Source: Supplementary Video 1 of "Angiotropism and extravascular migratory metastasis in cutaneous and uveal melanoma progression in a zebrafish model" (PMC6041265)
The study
The authors film human cutaneous and uveal melanoma cells together with blood-vessel cells, in a 3D co-culture and in zebrafish embryos, to study how the tumour cells interact with vessels.

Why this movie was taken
It is the co-culture recording for cutaneous melanoma. Human endothelial cells (HUVEC, unlabelled, grey) were seeded on a gel of basement membrane extract and left overnight to form a network of tubules. C8161 human cutaneous melanoma cells expressing GFP (green) were then plated on top. Single panel: green fluorescence over a grey transmitted-light image, IncuCyte S3 live-cell imager, 20x dry objective. Filming starts about 2 h after the melanoma cells were plated. The supplement gives a 24-hour video with one image every 15 min, but the file has only 61 frames, so the real interval between frames is unsure. No clock or scale bar is visible in the first and last frames.

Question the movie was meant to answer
How do the melanoma cells behave in the presence of the endothelial tubules over time, in position, movement and shape?

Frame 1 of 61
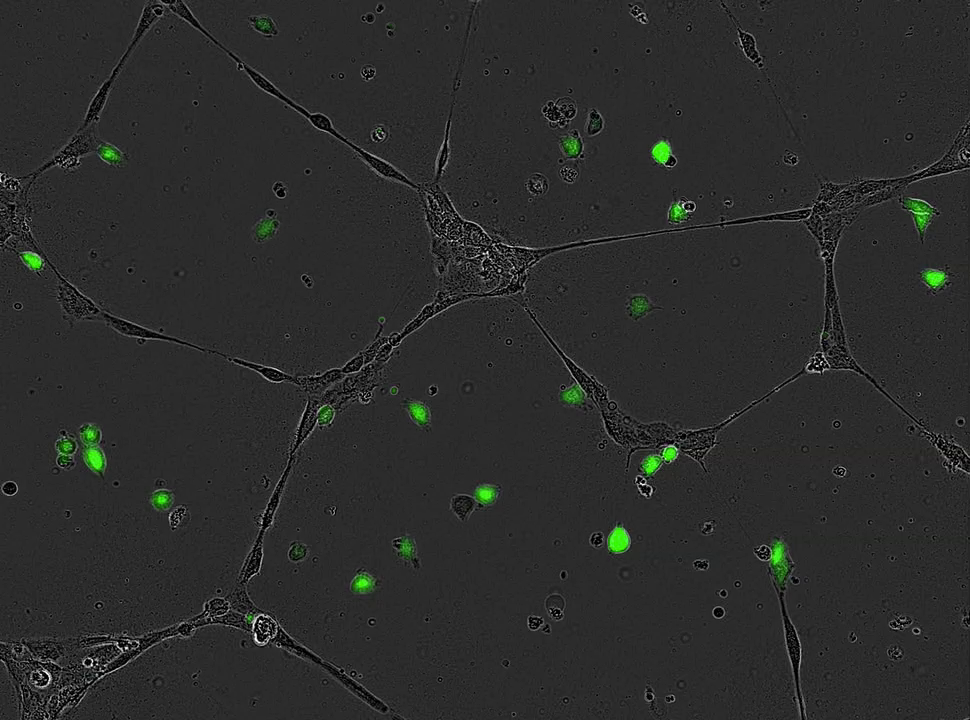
The endothelial cells have already organised overnight into a network of multicellular nodes joined by cords, some only one cell thick. On basement membrane extract, HUVEC are known to do this by gripping laminin-rich matrix through integrins, pulling on it and on each other, and aligning along the lines of tension. The taut, straight bridges and compact nodes here fit that, although transmitted light cannot show whether the cords have lumens. Such networks are also transient: HUVEC tubes on Matrigel become unstable and disintegrate after about 24 h (PMC9600603), so this one is nearing that age.

The C8161 cells, marked by GFP, are the newcomers. About 2 h after plating they lie singly or in small clusters, mostly on bare gel inside the meshes. Many are rounded or oval, while others have short points or ruffled edges, so they have begun to attach and spread but are not strongly elongated. About a quarter already touch endothelium: at the lower central node, the cord above it, the left-central node, the left-hand cord, probably the small upper-left node, and the free end of an isolated cord. These could be chance landings or early recruitment. GFP brightness varies, probably with expression level and focus, and dim or unlabelled single cells cannot be assigned confidently.

The experiment asks whether melanoma cells ignore the tubules, or migrate to them, stretch along them and perhaps alter them.

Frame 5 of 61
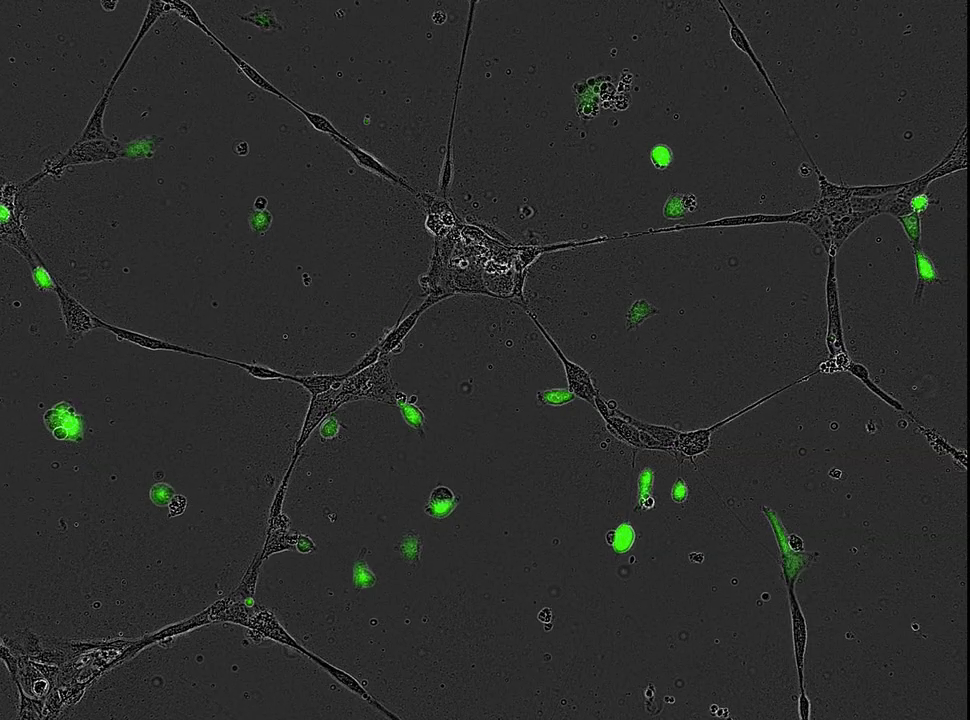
Contact between the two cell types is forming from both sides and is not yet stable. Beneath the left-central node, endothelium spreads out until its tip meets a melanoma cell that has barely moved. On the cord below it, an endothelial bulge now touches a faint GFP cell. These contacts therefore owe much to endothelial protrusion, not only to melanoma homing.

Elsewhere C8161 cells polarise: the one at the free end of the isolated cord stretches into a long spindle continuing the cord's line, and those under the right-hand node become elongated and line up, the uppermost now on the endothelium. Traction-aligned matrix or direct adhesion could guide this; the frames cannot separate them.

The two cells beside the lower central node have moved off it as that node slimmed, which weakens early recruitment there. The left-hand melanoma trio has quickly compacted into a clump, probably through cell–cell adhesion, while many isolated cells stay rounded and nearly stationary. The network is largely intact, and endothelium extends down the faint thread that already linked an upper cell to the upper right node, making that link more substantial.

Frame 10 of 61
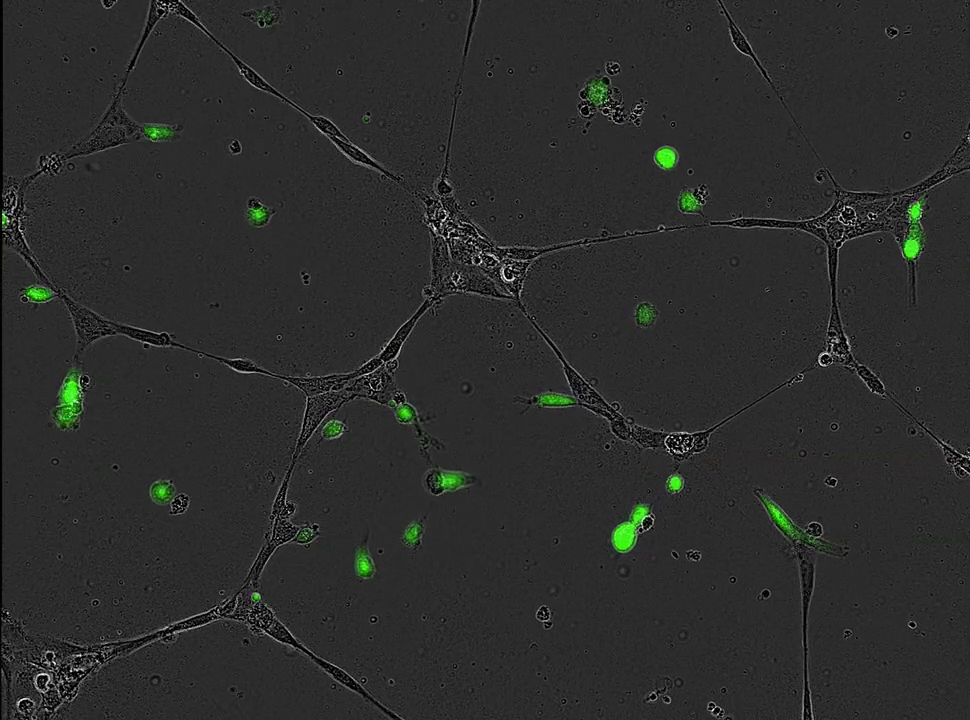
Contacts are now being drawn in as well as made. Under the right-hand node, the line of C8161 cells shortens: the lowest is hauled up against its neighbours until it touches the endothelial edge, trailing a thin tail, while the uppermost puts out a small foot toward the cord beyond. Active crawling and pulling by its neighbours would both fit. The left-hand clump, idle at first, abruptly stretches toward the cord above while endothelium there extends down to meet it. This suggests mutual attraction, by diffusible cues or matrix tension, but the frames cannot say which.

Not every approach lasts. The small cell below the lower central node moves back and forth and ends rounded, while its neighbour joins a bright rounded melanoma cell instead. At the isolated cord, the melanoma spindle has swung obliquely across the endothelial tip, so its earlier alignment with the cord was temporary.

The endothelium is remodelling too: the bridge between the central and right nodes thins, and a cell in the lower central node becomes a cluster of blebs, probably dying. Nothing links this to the melanoma cells.

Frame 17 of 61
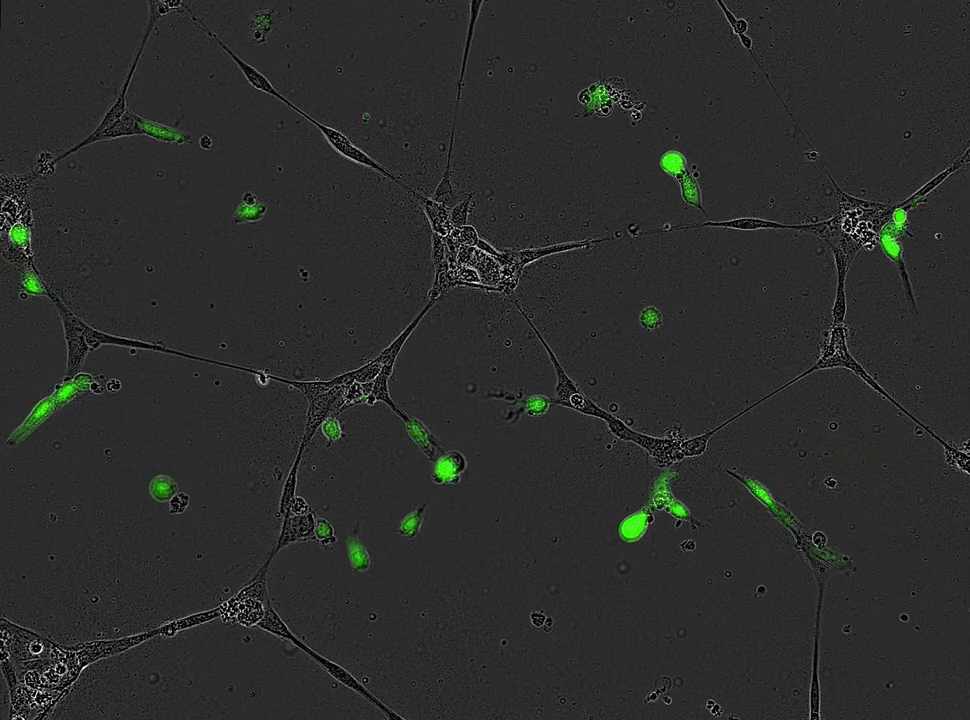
C8161 cells are now being recruited to the endothelium as chains as well as singly. Below the lower central node, the small rounded cell elongates against the node and then joins its two neighbours. The group later spreads a broad process up to the endothelium, while the brightest cell stays rounded at the outer end. This revives the recruitment I had doubted there. Under the left-central node another melanoma cell stretches between endothelium and a rounded partner, and one near the upper right bridge likewise elongates between a rounded partner and the bridge. The left-hand clump lengthens into a spindle anchored at the endothelial tip but pointing away from it. Cell–cell adhesion and traction probably build these chains.

What looked like one spindle on the isolated cord parts into two C8161 cells flanking the endothelial tip; the brighter extends across open gel toward the lower central node without reaching it. Contact does not guarantee elongation: the cell on the cord above that node rounds up.

Endothelial cells bleb in several nodes, probably dying, and the central–right bridge narrows to a thread. Melanoma cells touch the right node as it shrinks, but blebbing elsewhere without obvious melanoma contact argues against a simple killing effect.

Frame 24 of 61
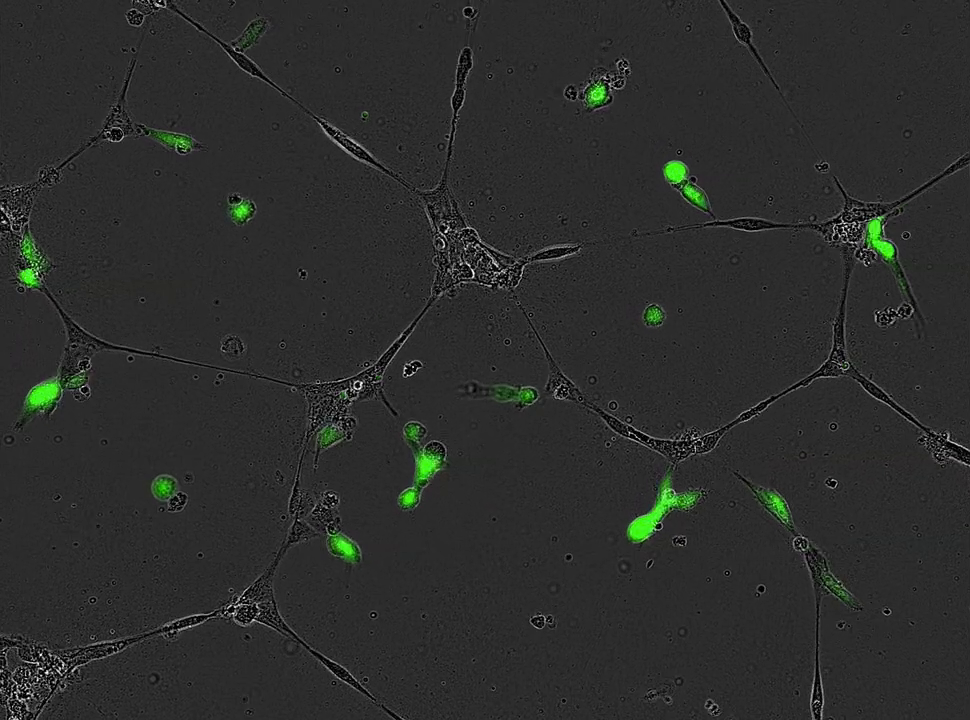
Melanoma–endothelial contacts are being broken and remade while melanoma cells hold together. Below the left-central node, the melanoma pair rounds away from the endothelial process and recruits a third C8161 cell beneath; the process shortens, briefly reaches the trio again, then loses it. Here melanoma–melanoma adhesion probably outlasts the heterotypic grip.

Elsewhere recruitment advances. Under the right node, C8161 cells shift inward over the endothelium, trailing a long tail. Another joins the faint GFP cell at the blebbing endothelial bulge on the lower-left cord, and a dim cell beside the upper cord elongates to meet it. The left-hand spindle contracts into a compact body against endothelium, suggesting its anchored end pulled the rest in. At the isolated cord, the two C8161 cells flanking the endothelial tip stay elongated on either side of it.

Endothelial links are failing: the central–right bridge is barely traceable, and the upper left node begins to bleb beside the melanoma cell attached to it. The fine upper-right thread is faint but not clearly lost. Blebbed cells are shed while the main nodes persist, so cell loss and traction, rather than melanoma contact alone, probably drive the remodelling.

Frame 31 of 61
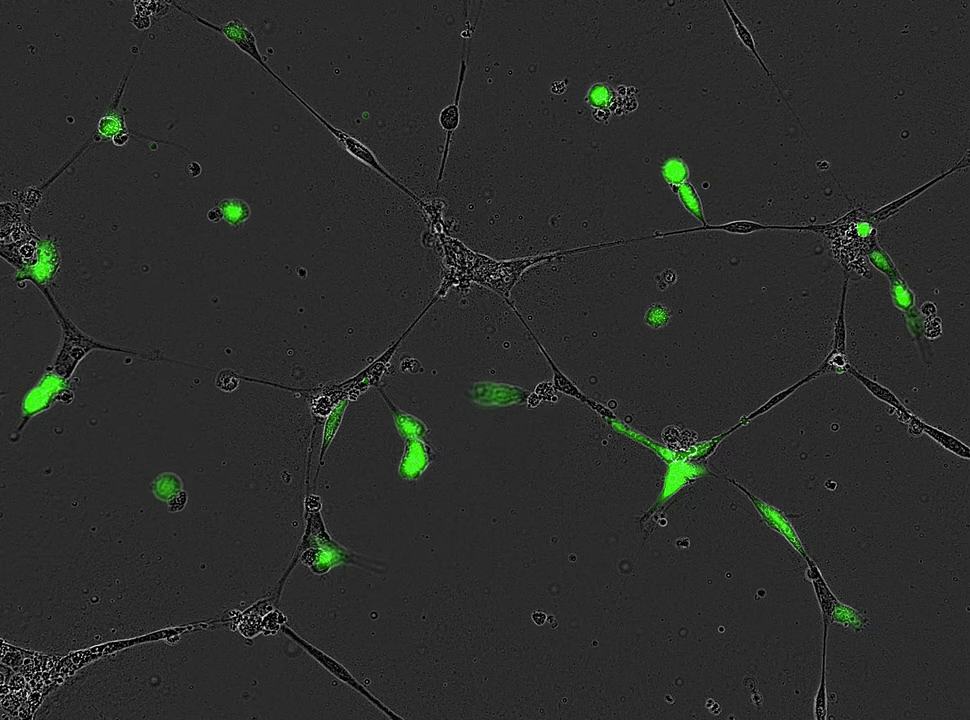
C8161 cells are now becoming part of the network, apparently where endothelium fails. At the lower central node, the melanoma group stayed below until the endothelial cells there collapsed into blebs; it then spread over the node and sent thin arms along both cords. The spindle cell on the isolated cord now reaches this node, so melanoma helps bridge a former gap. At the small upper-left node, a GFP cell likewise takes the place of blebbing endothelium, and the dim cell beside the upper cord now lies along it. Death probably frees matrix and tensioned cord remnants to grip, but a melanoma contribution to the killing cannot be excluded, since both groups had touched these nodes beforehand.

The endothelial collapse comes first, but nearly all the melanoma advance falls in the single step that follows, when the GFP pattern changes as much as over about six ordinary steps. Part of the recording is probably missing there, so the speed cannot be read.

Incorporation is not universal: the chain under the right node stretches back outward, and isolated cells stay round. I called the central–right bridge failing, but endothelium has re-extended along it, while the left cord thins to a thread.

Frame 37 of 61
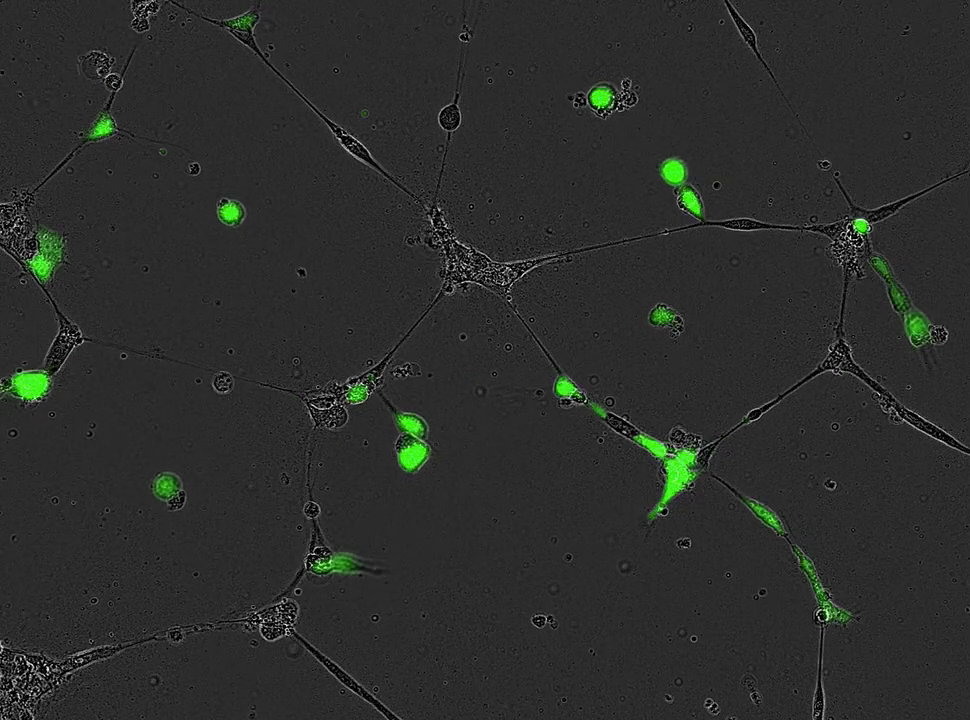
C8161 cells are joining the cords by sending out a process first, then hauling in the body. The dim oval cell beside the cord above the lower central node stays put, extends one arm to the cord, is briefly dumbbell-shaped, then pulls itself over and lines up along it. This probably reflects adhesion at the tip followed by actomyosin contraction; its brightening may partly be a return to focus. The neighbouring endothelial cell shifts toward the node, ending between this newcomer and the melanoma arm, which shortens. The cord here is now mixed, not simply replaced.

On the isolated cord, replacement fits better: the endothelial cell body contracts to a small sphere, then the adjacent melanoma cell stretches along its former track toward the next spindle. The melanoma cell under the left-central node instead climbs up and rounds on the endothelium.

One rounded endothelial cell, at the junction below the right node, spreads again, so rounding alone does not mean death. Distant melanoma cells remain round, as if cord contact, or the tensed matrix near it, is needed for stretching.

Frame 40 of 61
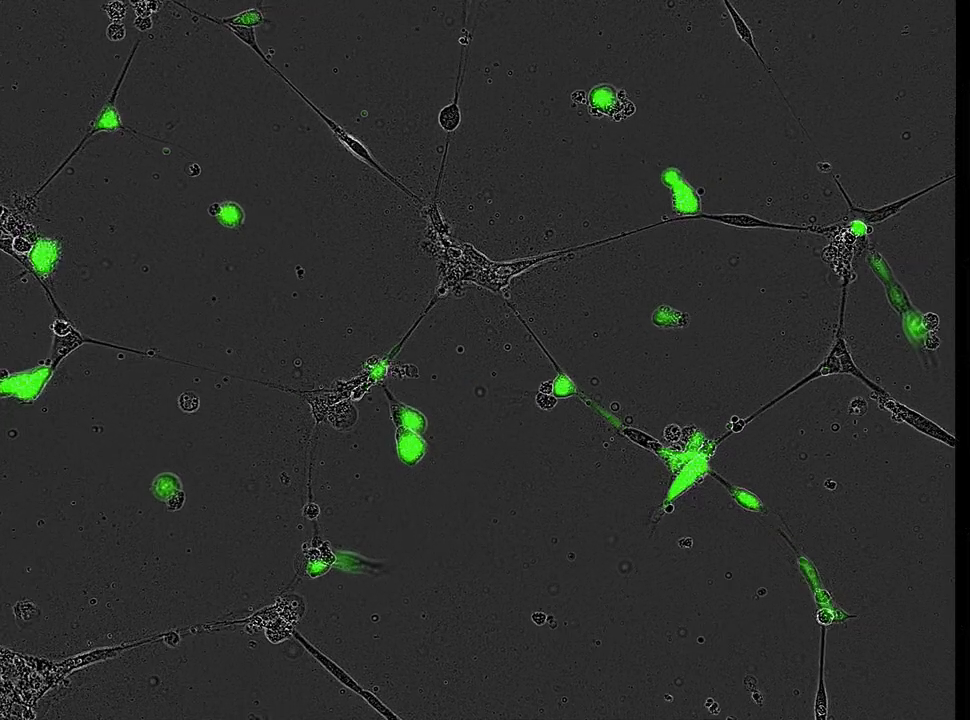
C8161 cells now pull on the cords as contractile members, and the joins they make are reversible. On the isolated cord, the upper spindle shortens early toward the lower central node and the lower melanoma cell also draws back, leaving only a fine thread between them. I called this replacement; it is better seen as temporary bridging, with the thread probably a retraction fibre or cord remnant.

Above that node, the newcomer stays anchored while its arm lengthens as the neighbouring endothelial cell moves on. At the left-central node, the rounded melanoma cell climbs onto the cord toward the central node and extends a process along it. Late and abruptly, the rounded cell of the upper-right pair collapses onto its cord-bound partner, probably pulled in by cell–cell adhesion.

Endothelial loss continues: the bulge on the cord right of the lower node breaks into beads, and melanoma reaches that side of the node. Yet the thin cord survives, and endothelium re-extends along the fading left cord. Most isolated cells stay round.

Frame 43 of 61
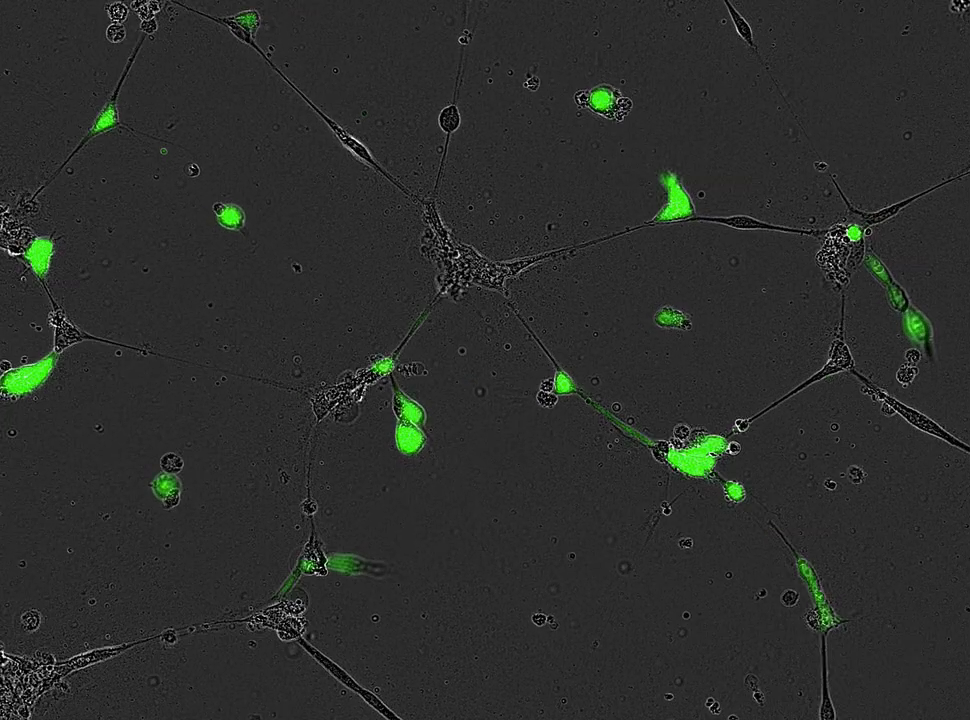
C8161 cells are consolidating their hold on the network by retracting from gel and extending along cords. At the lower central node, the long melanoma tail stays stretched over open gel, then snaps into the node in the last step, leaving fine fibres and a bead at its old tip. Such sudden rear release probably means adhesions failed under actomyosin tension. In the same step, the spindle on the isolated cord rounds up close to the node, weakening the bridge further.

Above this node, the neighbouring endothelial cell shortens into the node while the newcomer's thin arm follows and reaches it, so melanoma now occupies a stretch of cord that endothelium held. New processes also run from the left-central node toward the central node, and from the lower-left bulge to the endothelium below.

The upper-right pair compacts, then spreads a foot along the cord and re-extends upward, so its collapse was a step towards spreading. Most isolated cells stay round, which again points to the cords or nearby matrix as the cue. The exception, in the right-hand mesh, is oval because it bulges toward fragments of a dead cell stuck to it, possibly engulfing them.

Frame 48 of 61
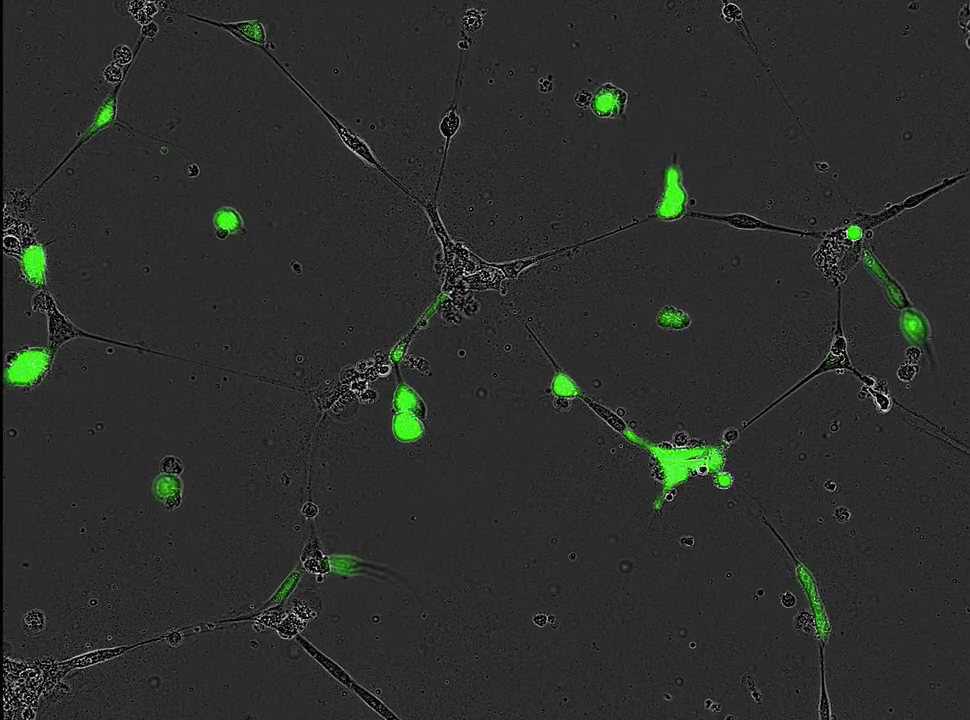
C8161 and endothelial cells now trade places along shared cords, so neither holds a stretch for long. Above the lower central node, the newcomer's arm thins and withdraws while the endothelial cell rounded at the node spreads back onto the cord and crawls toward the newcomer, with a short melanoma process following behind. I said melanoma now occupied that stretch, but its hold was temporary. The newcomer's other link to the central node also breaks, then largely regrows.

At the left-central node, the climbing melanoma cell stretches along its cord until its process touches the blebbing central node, again process first and body behind. The lower node's melanoma group re-extends over the fibres left by its retracted tail, probably reusing them as adhesive tracks. The cord-hugging foot of the upper-right pair shortens.

Endothelial cells on two right-hand cords contract and round without visible melanoma contact, leaving thin threads. Contact is therefore not required; intrinsic network ageing and a soluble melanoma factor both remain possible. Most isolated melanoma cells stay round, while the oval one takes the attached fragments into its outline, probably engulfing them.

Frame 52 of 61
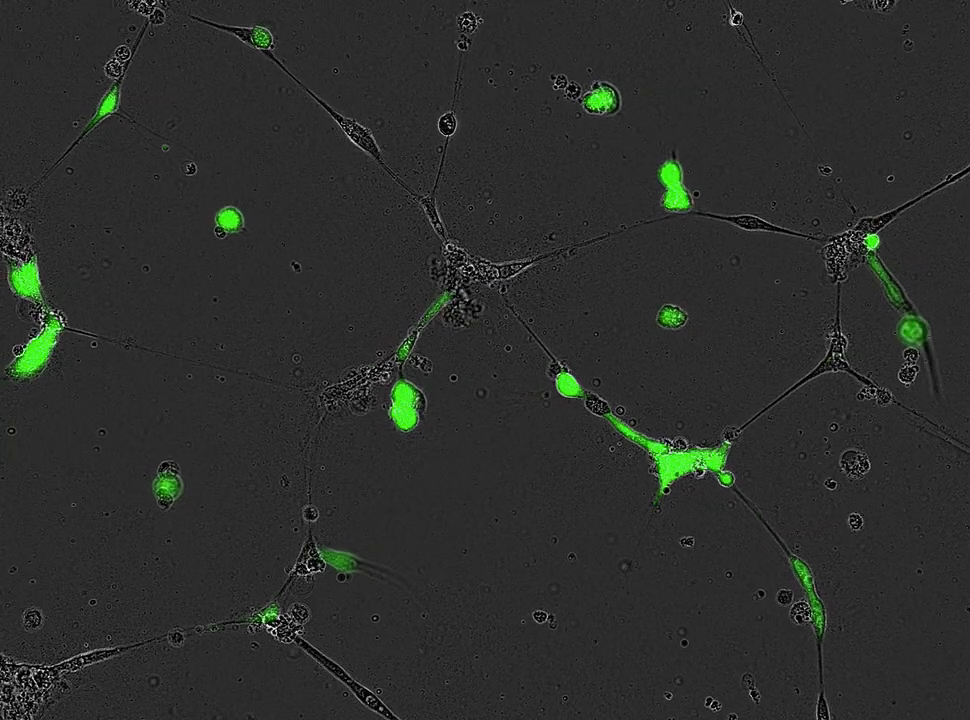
C8161 cells again gain ground where endothelium fails, but this time they are in place beforehand. At the left-hand node, two melanoma cells flank one endothelial cell. The lower one stretches steadily up to it while it narrows, and in the last step the endothelial cell collapses into blebs as both melanoma cells extend into its place, nearly meeting at the base of the cord. Contact preceding collapse leaves room for melanoma traction or toxicity, although blebbing on a right-hand cord without visible melanoma contact shows that touch is not always needed.

Above the lower central node, the endothelial cell retreats and compacts against the newcomer as the melanoma arm advances along the vacated cord. The bridge to the isolated cord, which I called weakening, is restored as a taut thread from the node's rounded melanoma cell to the spindle beyond.

Holds remain reversible: the lower-left melanoma cell contracts into its junction, and the upper-right pair rounds up. Isolated cells stay round, and the one that had bulged around dead-cell fragments is rounding up again.

